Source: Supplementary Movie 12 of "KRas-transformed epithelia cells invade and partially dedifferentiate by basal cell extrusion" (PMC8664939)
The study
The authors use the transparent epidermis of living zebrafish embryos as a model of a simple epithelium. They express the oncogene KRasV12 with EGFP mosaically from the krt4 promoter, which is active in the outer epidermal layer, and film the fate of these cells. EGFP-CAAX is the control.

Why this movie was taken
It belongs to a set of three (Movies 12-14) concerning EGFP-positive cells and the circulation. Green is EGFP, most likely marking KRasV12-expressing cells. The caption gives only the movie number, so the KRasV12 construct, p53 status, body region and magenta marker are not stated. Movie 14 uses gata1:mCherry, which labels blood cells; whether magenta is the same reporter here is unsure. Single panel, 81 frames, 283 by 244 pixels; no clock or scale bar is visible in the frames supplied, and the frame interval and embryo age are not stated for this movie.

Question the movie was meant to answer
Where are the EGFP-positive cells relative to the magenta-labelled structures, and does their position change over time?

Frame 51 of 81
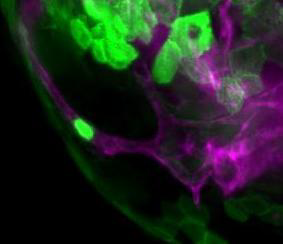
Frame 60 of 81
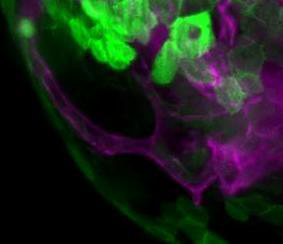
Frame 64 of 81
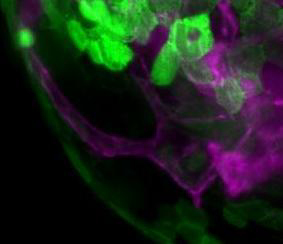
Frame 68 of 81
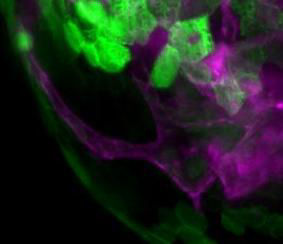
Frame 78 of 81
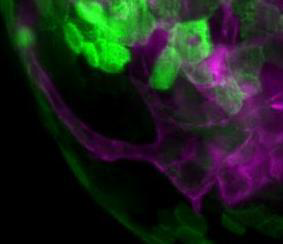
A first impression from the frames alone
The isolated EGFP-positive cell relocates along the strand in a single step and stops again. For almost 60 frames the compact EGFP-positive cell sits on the strand. By frame 60 its place is empty, and a similar cell lies about five cell lengths away at the far end of the same strand, where it then stays. Clustered skin cells do not jump with it. Hold, sudden transport and renewed hold along a tube fit a lodged cell released by fluid better than crawling, and suggest how an EGFP-positive cell could spread in steps through small vessels. Identity across the jump is inferred, since no intermediate position is caught.

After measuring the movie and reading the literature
A stuck KRas cell suddenly shifts along its vessel
In one fish embryo, a cancer-like skin cell lodged in a small blood vessel stayed near one spot for 158 movie frames; then, between one frame and the next, that spot emptied, a similar cell lay at the vessel's far end, and the stretch between them became wider.

The jump is real, but it is one event, in one cell, in one embryo. In Movie 12 a compact green cell occupies one place on a narrow vessel in 59 of 59 frames. In frame 60 that place is empty and a similar cell lies 119 pixels away, about five cell lengths, at the vessel's far end, where it stays for the remaining 22 frames. The two places are never filled together. Neighbouring tissue moves half a pixel or less.

Three tests cannot be run on these movies: proof that it is the same cell, proof that it lies inside the vessel, and the direction of flow. Only 34-51% of the fluorescence is recovered at the blurred new site, so replacement by a second cell keeps about 0.12.

The magenta marker is an endothelial reporter, and the authors call the cell stuck within the vessel. Movie 13 is the same embryo at lower zoom. It lengthens the hold to 158 frames but is no independent repeat. Movie 14, with labelled blood, gives one: a cell held for 30 frames is carried off over seven, with red cells behind it. It is not seen to stop again, so the whole hold-jump-hold sequence stands at one of two embryos.

The cell also crept about 10 pixels towards the branch before jumping the other way, and Movie 13 shows that this creep had reversed earlier. In the interval of the jump, the stretch it crossed widened from about 9.4 to 14.6 pixels, against a largest earlier step of 1.2; a threshold-free measure agrees. It partly relaxed later.

Some measurements complicate a simple plug. One branch-side stretch widened but its neighbour showed no clear step, two nearby red structures dimmed by 21-25% in the same frame, and red sharpness fell there. So the change was local but not confined to the plugged stretch. Only 1 of 52 vascular blocks in Movie 13 changed at that step; wide tissue movement came three to four steps later, and an earlier wide movement did not free the cell. That weakens shaking as the trigger. Whether the cell gave way, or a local pressure change freed it and opened the vessel, is undecided.

Carriage by fluid is the best explanation, 0.8. The paper reports lodging and impeded flow, but I found no mention of release or re-lodging in the passages read; Fig. 2 and the Supplementary Information show no vessel experiment. The nearest paper opened, PMC5613480, shows size-limited arrest of injected melanoma cells. What is left is one clear, natural case of release. A role in spread is untested.

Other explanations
1. Two cells: one washed out and another lodged in the same interval (0.12). For: 49-66% less fluorescence; other green cells appear abruptly in this embryo. Against: needs coincidence; no double occupancy.
2. Fast crawling (0.03). Creep was 9.7 px in 58 frames against 119 px in one interval, in the opposite direction.
3. What triggered release: (a) the cell gave way and its departure reopened the vessel; (b) a local pressure or flow change did both; (c) embryo movement shook it free. (a) and (b) cannot be separated, since all changes fall in one interval; the abrupt dimming of two neighbouring red structures leans towards (b) or to a pressure wave following (a). (c) is weakened: wide tissue movement comes three to four steps after the jump (27-28 of 52 blocks against 1), and an earlier wide movement at Movie 13 frame 50-51 (19 of 52 blocks) did not free the cell. These concern the trigger, not the carriage, so they are not added to the total.
4. Artefact: splice, drift, focus (0.02). Green structures stay sharp and in place. Movie 13 excludes editing only, being the same recording.
5. Cell outside the vessel wall (0.03). Not testable without z sections.

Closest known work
Nearest opened: PMC5613480 (passages): adult zebrafish melanoma cells flow or arrest, 73% at bends or branch points; arrested cells are wider than the adjacent vessel's narrowest point. Same: lodging by size. Differs: injected cells, adults, no release and re-lodging of one cell in the passages read.
PMC8664939 (source, opened): the same cell lodged; no release described.
PMC8222393 (opened, passages): injected tumour cells arrest in 48 hpf embryos and endothelium remodels around them to restore flow. Differs: flow restored by wrapping, not by the plug moving on.
PMC8495265 (opened, few passages): injected osteosarcoma cells arrest in tail vessels; no release in passages read.
PMC9618776 (opened, searched): later KRasV12 confinement paper; no match for blood, vessel or arrest.
PMC9072532 (abstract only): cells traversing capillary-sized channels under pressure.
Left as new: one frame-resolved release and re-lodging of a naturally invading (not injected) cell, with local vessel widening. That lodged cells can be dislodged is general knowledge, from memory and not tested.

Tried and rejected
Drift or embryo shift as cause: rejected, tissue still at frame 60, 1 of 52 blocks. Splice: rejected. Focus change: green structures stay sharp; but red sharpness of the lower-right strand falls (12.6 to 8.5), so a local depth change of deeper vessels is not excluded. My earlier statement that both sides widen: narrowed, since one of two branch-side stretches shows no clear half-maximum step. Vertical-limb widths: too noisy. Identity by fluorescence: inconclusive, leaning against. Steady one-way creep: rejected, path reverses around Movie 13 frame 89. First Movie 13 creep track and far-site reading were contaminated by the cluster; creep was redone, far-site reading not used. Flow direction: not determinable.

